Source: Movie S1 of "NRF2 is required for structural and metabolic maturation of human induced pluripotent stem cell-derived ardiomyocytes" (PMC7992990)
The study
The authors turn human induced pluripotent stem cells, made from urine-derived epithelial cells, into cardiomyocytes (hiPSC-CMs) by adjusting Wnt signalling with CHIR99021 and then IWP2. They then lower NRF2, or its inhibitor KEAP1, with siRNA and examine cell structure, calcium handling and mitochondria.

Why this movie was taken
It is part of the basic description of the differentiated cells, before any siRNA experiment. The text cites it for day 13 of induction; the caption gives no day. The view is a single grey panel, apparently transmitted light, with no fluorescent marker mentioned. Scale bar 1000 µm. No clock is printed and the frame interval is not stated; many frames are repeats (566 frames, about 189 distinct). The first and last frames appear to show different areas, so the field may change during the movie. No stimulation is mentioned.

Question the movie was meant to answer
What activity, if any, do the differentiated cells show on their own, and how is it distributed in space and time?

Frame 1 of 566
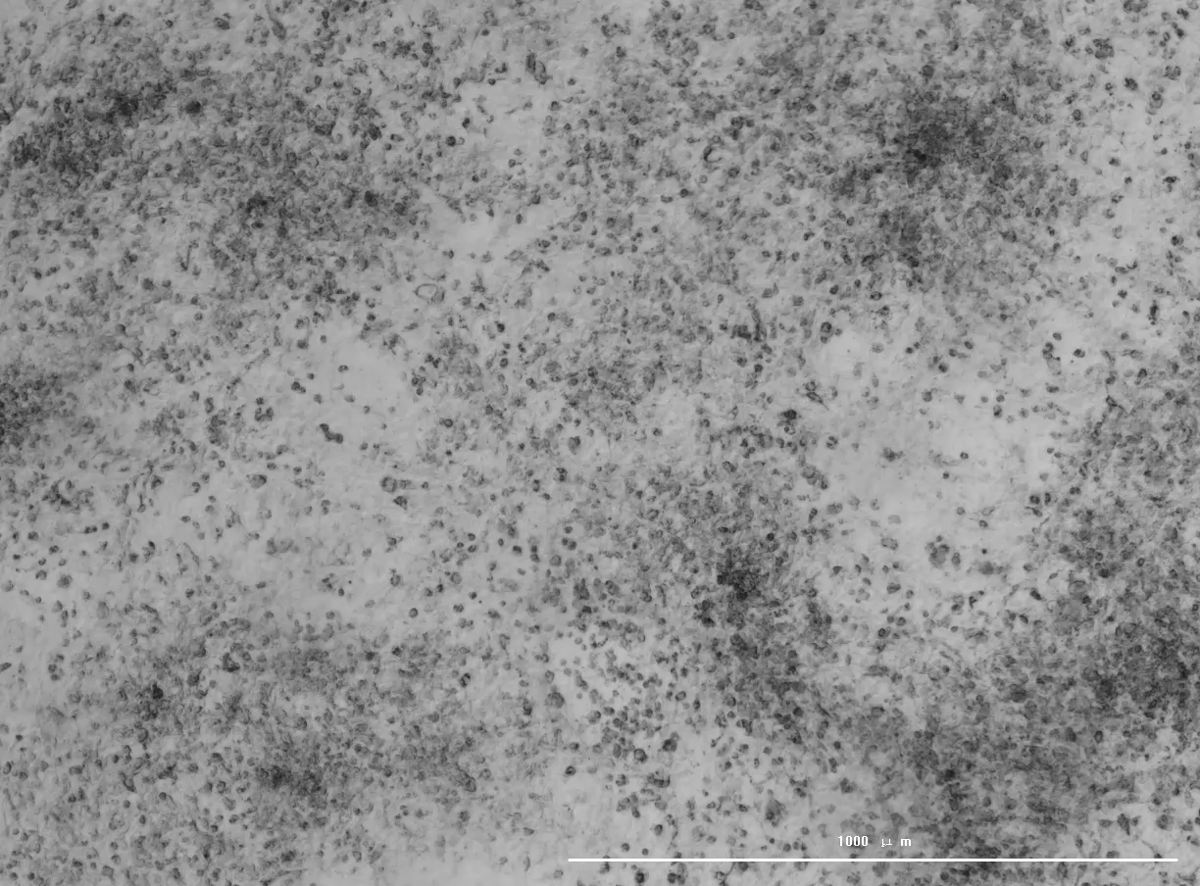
The differentiating culture has built an uneven sheet in which dense, multilayered patches join into ridges around thinner areas, several hundred micrometres across, where cells lie flat or sparse. Contrast here comes from light lost in thicker tissue, so the darkest patches are where cells are most piled up. Many small round cells sit over both regions; they are probably dead or loosely attached cells left by the differentiation, which typically kills many cells, though without a marker I cannot tell.

Wnt activation by CHIR99021 drives stem cells toward mesoderm, and later Wnt inhibition by IWP2 steers that mesoderm to a cardiac fate. In other hiPSC-CM cultures, immature cardiomyocytes fire spontaneously: membrane currents and calcium cycling from the sarcoplasmic reticulum depolarise the cell, calcium enters and is released, and calcium binding to troponin lets myosin pull on actin. Gap junctions pass the action potential on, so connected cells contract nearly together, while non-myocytes or gaps can separate them.

The movie asks whether these cells contract unprompted, and whether as one sheet or as separate patches. A single frame cannot show beating or which cells are cardiomyocytes; the continuous ridges would merely offer a path for conduction if they are muscle.

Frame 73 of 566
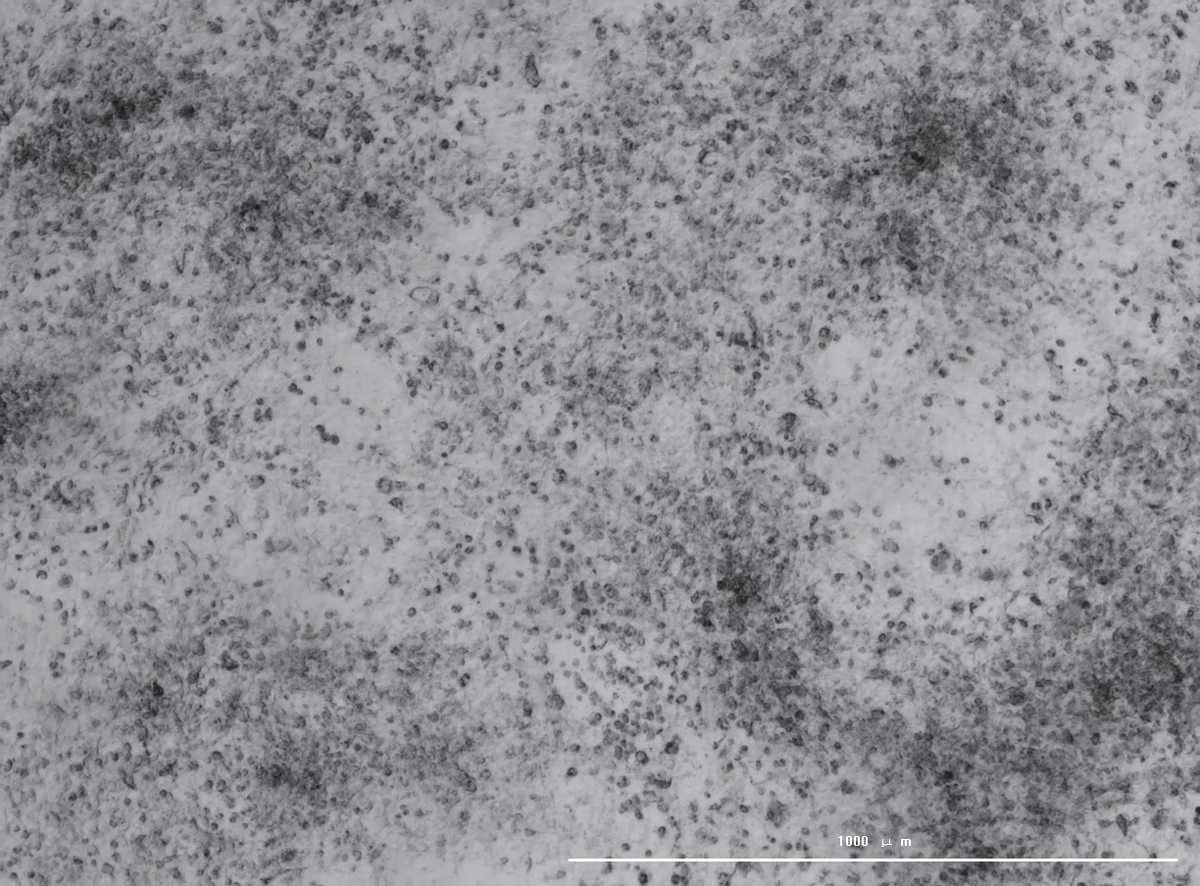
The culture contracts on its own and in a steady rhythm: four beats cross this area, one about every 16–18 frames, each moving attached cells roughly 5–15 µm and letting them return among the same neighbours. Directions differ from place to place and cells in the far lower corner move less than 5 µm, so this is not a stage shift, and cells that return every time are not crawling.

The tissue does not shorten everywhere at once. Shortening begins in and around the isolated dense patch and reaches the far lower tissue about 6–7 frames later, in the same order at each beat. Most simply, an action potential passes from cell to cell through gap junctions; each region shortens as calcium rises and recoils as calcium is pumped back into the sarcoplasmic reticulum and crossbridges release. Neither voltage nor calcium is visible here. The wave may enter from outside the field, so the pacemaker is not located, and without a clock the interval cannot be turned into a rate.

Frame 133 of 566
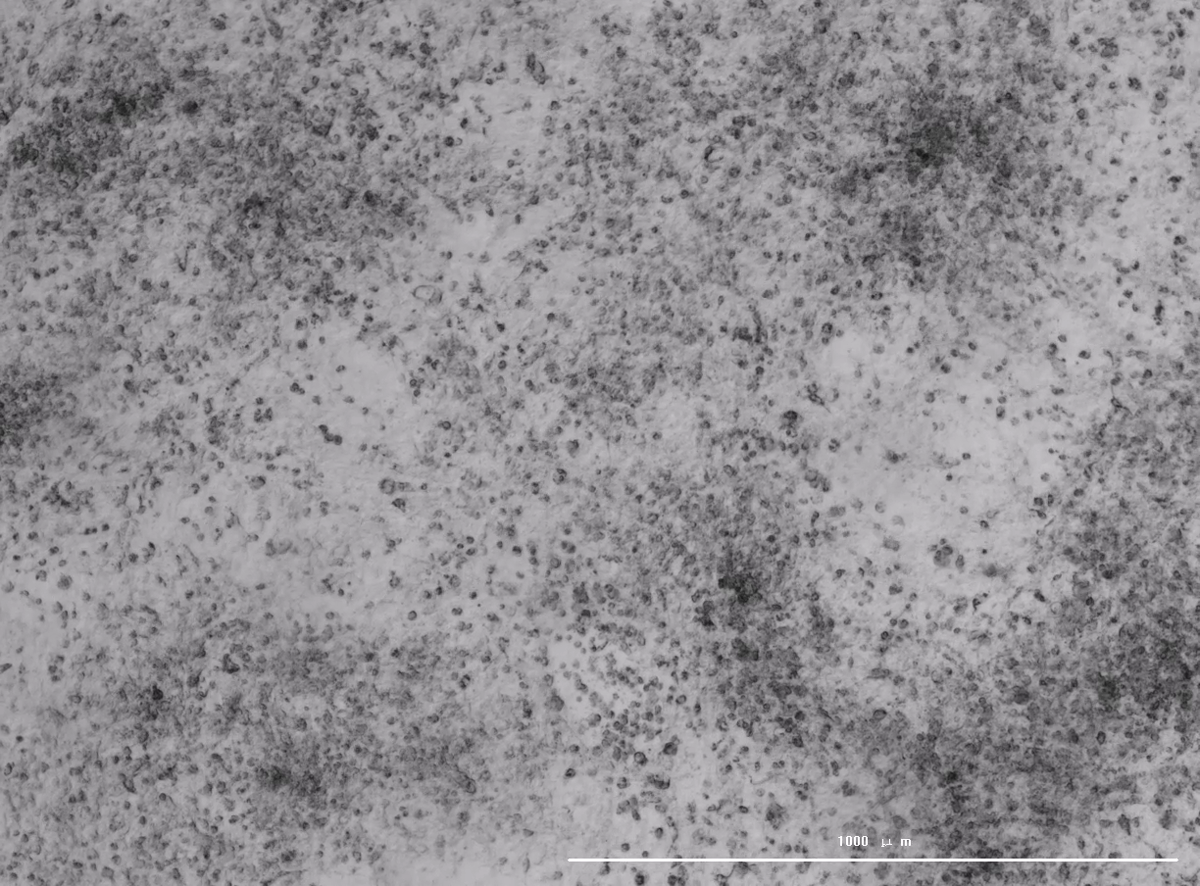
The area beats three more times at the same interval, so the rhythm is regular over this record: shortening again starts around the isolated dense patch and reaches the far lower tissue about 6–7 frames later. A repeated order at each beat fits conduction through coupled cells better than separate patches firing independently, though mechanical waves can lag or differ from the electrical one. Cells keep the same neighbours, so migration or detachment is not driving this.

The movement is mechanically uneven. The ridges bordering the thin area shorten by about 4% in area, while the thin area itself shortens by only about 1% yet is displaced by about 10 µm, so its cells are probably mostly carried by the muscle around them. Large displacement therefore need not mark strong contraction. The lower tissue moves less than 5 µm but still shortens by 2–3%, so small displacement need not mean it is passive. Elastic matrix and cell-cell junctions would help restore positions as tension falls. Where the wave first arises, inside or outside the field, remains unknown.

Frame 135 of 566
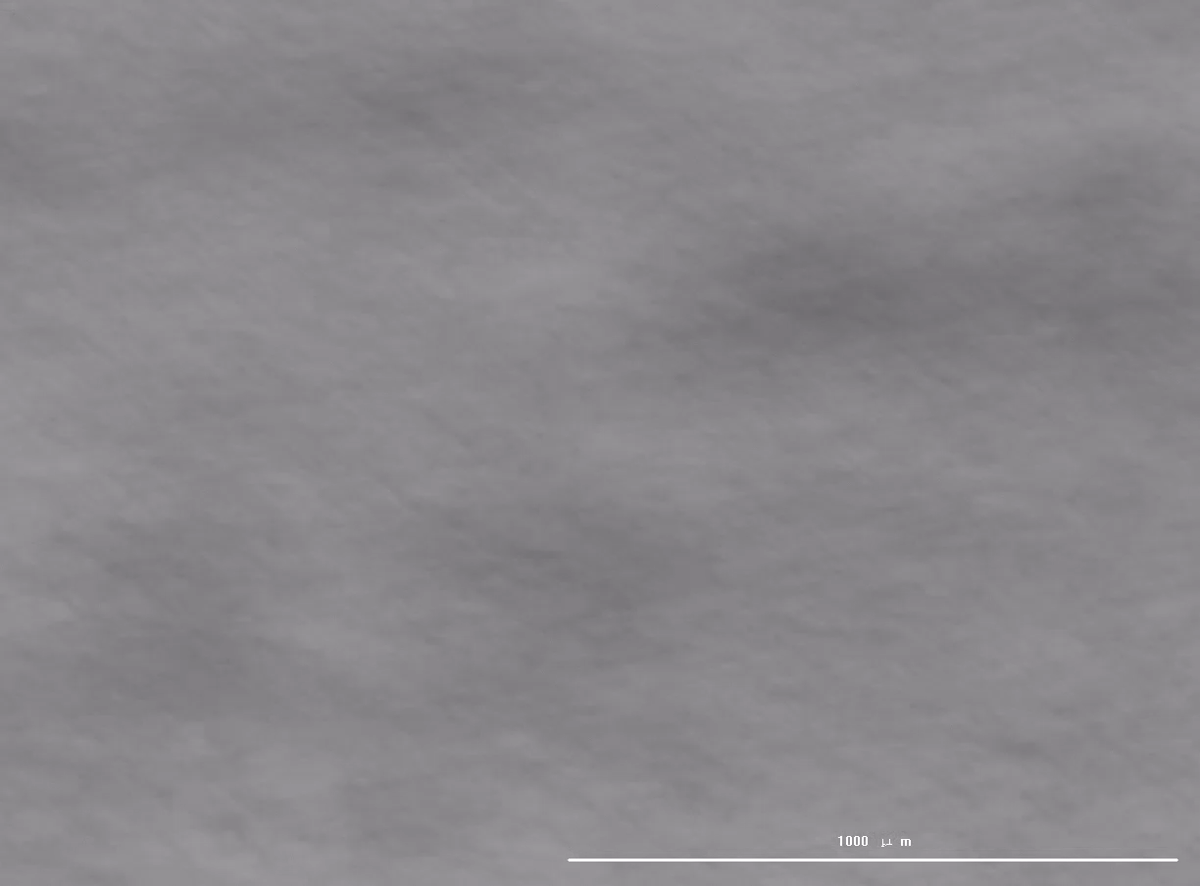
The culture itself shows no identifiable response here: its cells hold position at first, then every one loses its outline at once, most likely because the dish or stage is being moved to another area. A contraction could not plausibly do this. Earlier tissue excursions were only about 10 µm and differed between regions, whereas this smearing erases cells across the whole field, including the lower tissue that had barely moved. Detachment or sudden death would not blur everything together either. The broad darker bands are probably smeared dense tissue, so they say nothing about new cell organisation.

For the question of distribution, this ends the record of the first region. If the next area also beats, that would show activity is not confined to one patch, but areas viewed in turn cannot reveal whether they fire together or share a pacemaker. The move may also jostle loose round cells and fluid, so brief motion just afterwards need not be contraction.

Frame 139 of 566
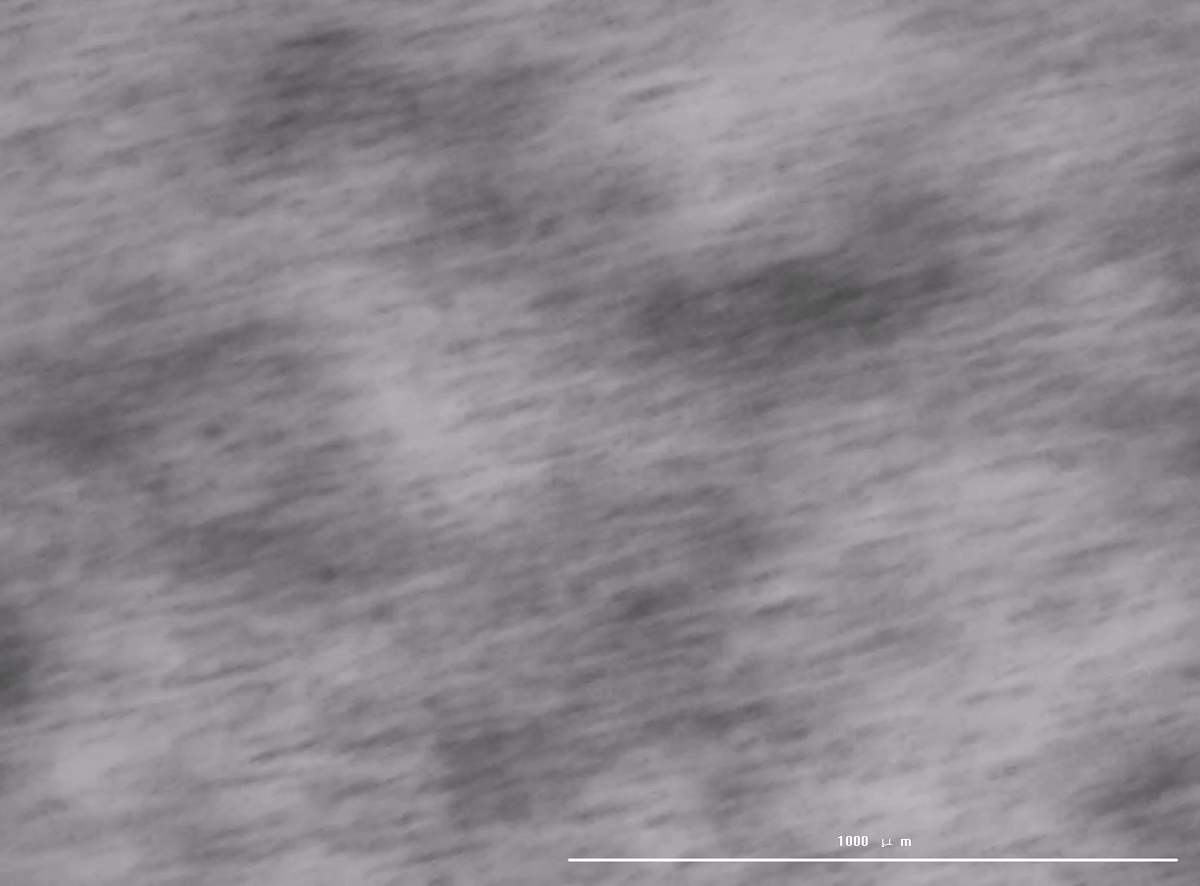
The culture shows no biological change that can be read here, because the dish is still being moved: the cells stay smeared almost unchanged, then reappear as short parallel streaks as the travel probably slows. Those streaks should not be taken for elongated, aligned cardiomyocytes or myofibrils. They share one slant across both dense and thin tissue, whereas real cell alignment usually varies around ridges and gaps, and a sheet could not reorganise within a frame or so. They are also several tens of micrometres long, well beyond the roughly 10 µm excursions of the earlier tissue.

The tissue now coming into view again appears patchy, with darker, probably multilayered clumps separated by lighter, thinner areas. That would fit uneven growth and cell survival during differentiation beyond the first region, but cell boundaries and connections between clumps remain unresolved. Whether this tissue beats has to wait until it is still.

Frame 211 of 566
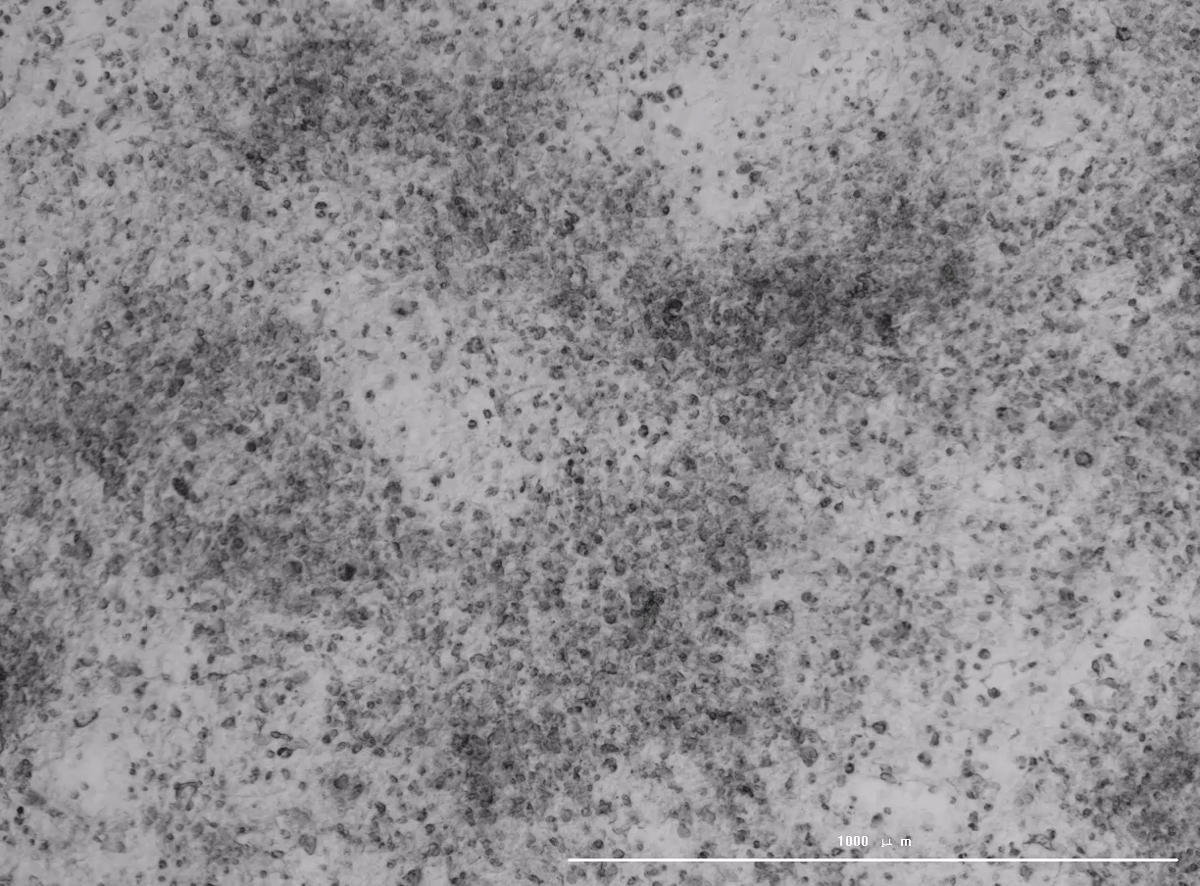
The second region beats on its own, and with the same interval as the first, about 16–17 frames. Once the tissue settles, four beats pass; cells move 9–21 µm and return almost exactly to place, with the same neighbours. At rest, views three beats apart differ by less than 1 µm, which excludes leftover stage drift.

Shortening again travels. It starts at the margin on one side of the pale gap, crosses the gap and reaches the opposite margin about 5 frames later, each time in this order. Cells are first drawn toward the side that shortens first, then pulled a little past their resting places the other way as the contraction moves on, as expected if coupled cardiomyocytes shorten in turn and stretch their neighbours.

The thin and sparse cover takes part: sparse cells move about as far as dense tissue, and at this resolution the pale gap and its flanks shorten by a similar 3–4%. The thin cover may therefore contain muscle, or be squeezed by it. The earlier streaks now resolve into mostly round cells and irregular clumps, confirming they were not aligned fibres.

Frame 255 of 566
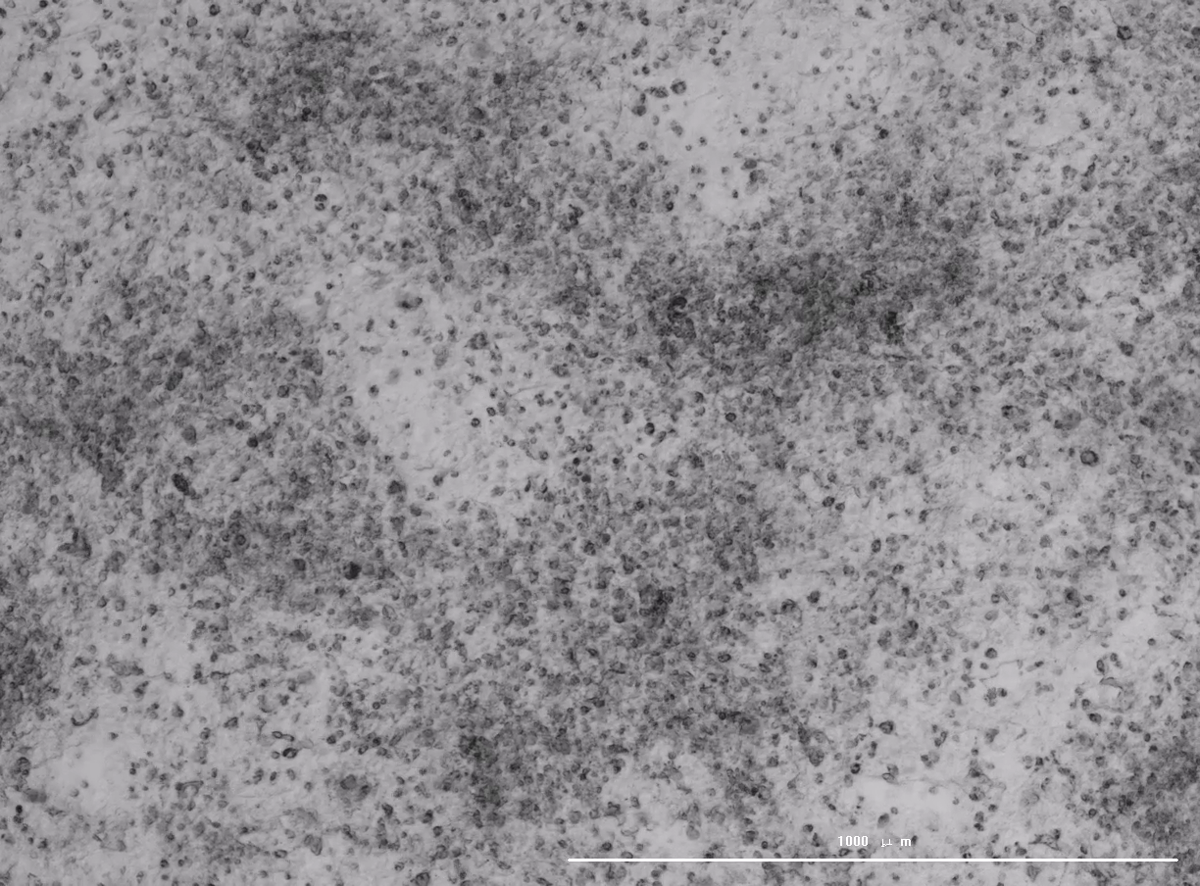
The second region keeps its rhythm and its route. From a contracted start the tissue recoils, then makes two further full beats about 17 frames apart, each moving cells 9–21 µm and returning them to place with the same neighbours. Each beat first shortens the margin on one side of the pale gap and arrives at the opposite margin about 5 frames later. The delay is seen in local shortening, not just in displacement, so it is more likely conduction from cell to cell than slow elastic recoil.

Both sides also show the same asymmetric beat: a quick shortening over about 3–6 frames and a slower lengthening, as when crossbridges form quickly after calcium rises and release more gradually as it is cleared. Just before its own turn, tissue on the far side is stretched slightly by the side already contracting.

Cells near the upper pale zone move least, about 8 µm, while cells in dense and sparse cover elsewhere move two or more times as far. At the end the whole field is relaxed, between beats. The wave may begin outside the field, so the pacemaker is not located.

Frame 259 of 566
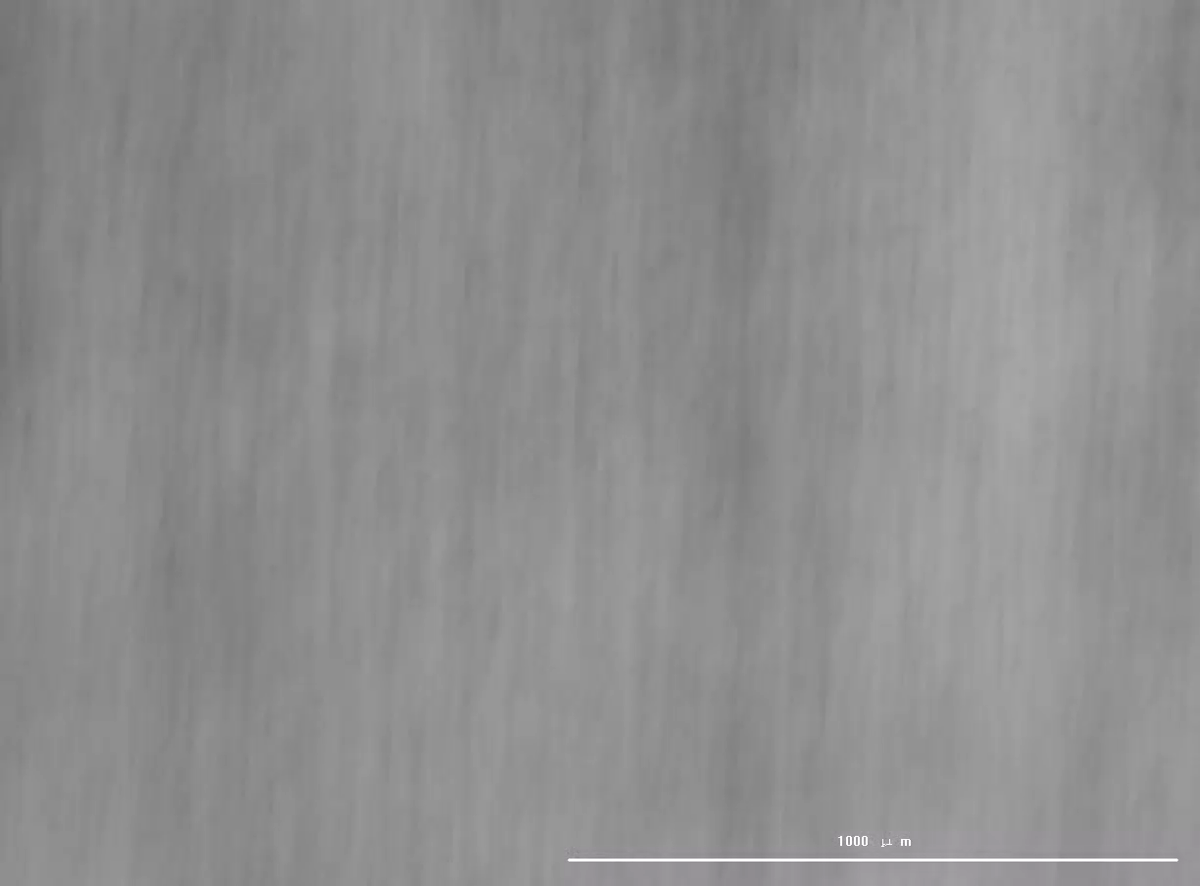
The culture shows no readable biological change here: the cells of the second region hold the same positions, relaxed between beats, then lose their outlines all at once, most likely because the dish is being moved to another area. Dense clumps and sparse areas smear along nearly one shared direction, so the streaks are no more evidence of aligned muscle fibres than those in the first move. A beat shifted this tissue by only 10–20 µm, and unevenly, so contraction could not produce this.

The stillness beforehand is one image repeated, so it is not a pause in the rhythm. By the interval kept so far, the next beat was about due when the dish moved.

This record of the second region therefore closes after about six regular beats, each crossing the field from the same side, but without a rate in seconds or a pacemaker site.

